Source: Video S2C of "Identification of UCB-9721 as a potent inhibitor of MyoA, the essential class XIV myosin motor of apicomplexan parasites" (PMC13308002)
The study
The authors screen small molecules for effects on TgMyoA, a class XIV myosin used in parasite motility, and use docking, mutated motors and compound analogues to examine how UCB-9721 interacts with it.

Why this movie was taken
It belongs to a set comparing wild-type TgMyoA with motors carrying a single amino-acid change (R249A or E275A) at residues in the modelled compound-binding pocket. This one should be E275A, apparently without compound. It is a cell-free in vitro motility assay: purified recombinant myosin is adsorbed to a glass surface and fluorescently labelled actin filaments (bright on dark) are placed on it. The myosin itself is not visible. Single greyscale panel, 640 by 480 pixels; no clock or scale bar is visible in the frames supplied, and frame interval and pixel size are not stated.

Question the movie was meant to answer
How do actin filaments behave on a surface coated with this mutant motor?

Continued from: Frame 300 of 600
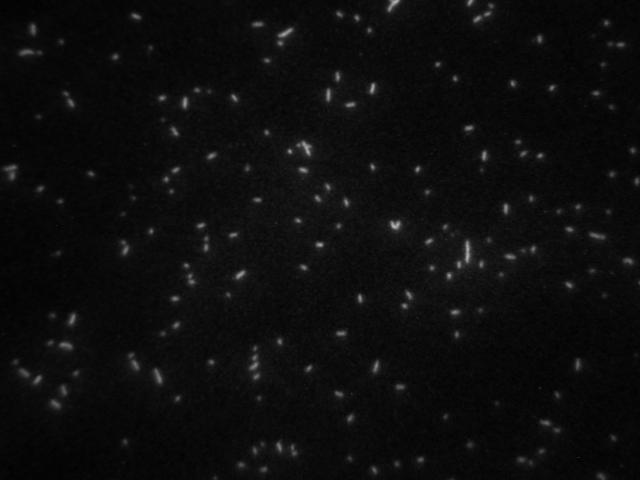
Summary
Surface-bound TgMyoA heads, probably carrying E275A, take turns binding actin, stroking and releasing as ATP binds, so filaments slide lengthwise. Neighbours glide in opposite directions from frames 1–18, excluding flow or drift and fitting polarity-set headings. About seven in ten trackable filaments move and roughly a quarter are still in any interval, with little change over the run. By frame 150 the longest filament has travelled over three and a half lengths and turned roughly a right angle (frames 115–132). Filaments cross and overlap without stalling; between frames 66 and 82 the longest and a short one pass head-on.

Holding is not permanent. One glider's front stops near frames 41–46 and its body bows; another stops abruptly near frame 105. Two rods that begin held start gliding near frames 52 and 96. The curved filament stays in place, running through the same arch-to-U cycle every 56–60 frames, then stalls as a U from about frame 80. A few short filaments vanish, probably by detaching.

Frames 151–600 are three exact copies of frames 1–150, so they add no evidence.

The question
The mutant motor moves actin steadily, directionally and independently, but slowly. Frame for frame its gliders cover about one eighth of the distance seen in the companion wild-type movie, whereas filaments in the companion R249A movie pivot and flex without gliding. This assumes equal frame interval and magnification, but the ratio matches the supplement's listed speeds (4.6, 0.0 and 0.6 μm/s for wild type, R249A and E275A), which also supports this movie being E275A. So the substitution leaves the motor cycle intact while slowing it; which step is slowed cannot be seen. More filaments are held here than in the group's published wild-type assays, where 92.5% moved [PMC10185354], but one field without matched surface density cannot tie that to the mutation. With no compound apparently present, the movie says nothing about UCB-9721 sensitivity.

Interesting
1. Gliders are caught and released. Two working filaments became held and two held ones began to glide, so holds belong to places on the surface more than to bad actin. I am fairly sure of the events, unsure whether dead heads or glass are responsible. Removing ATP-insensitive heads by actin sedimentation with ATP, and counting captures per distance travelled, would test this.

2. Pace is nearly independent of length. Median speed differs by only about a tenth between the shortest and longest gliders, suggesting that each head's cycle sets speed and few heads suffice. I am fairly confident for this surface density; speed against length at lower densities would test it.

3. The curved filament probably beats. It returns almost exactly to the same shapes about 58 frames apart; at the 10 frames per second used in the group's earlier assays [PMC10185354] that would be about 6 s. Simulated filaments pinned over motors rotate or beat when motor force is enough to buckle them [PMC12056559]. I am sure of the repeat, moderately confident of the cause, because this is one filament for about one and a half cycles and held filaments on R249A also flex. Timing such filaments against ATP concentration would separate motor force from thermal motion.

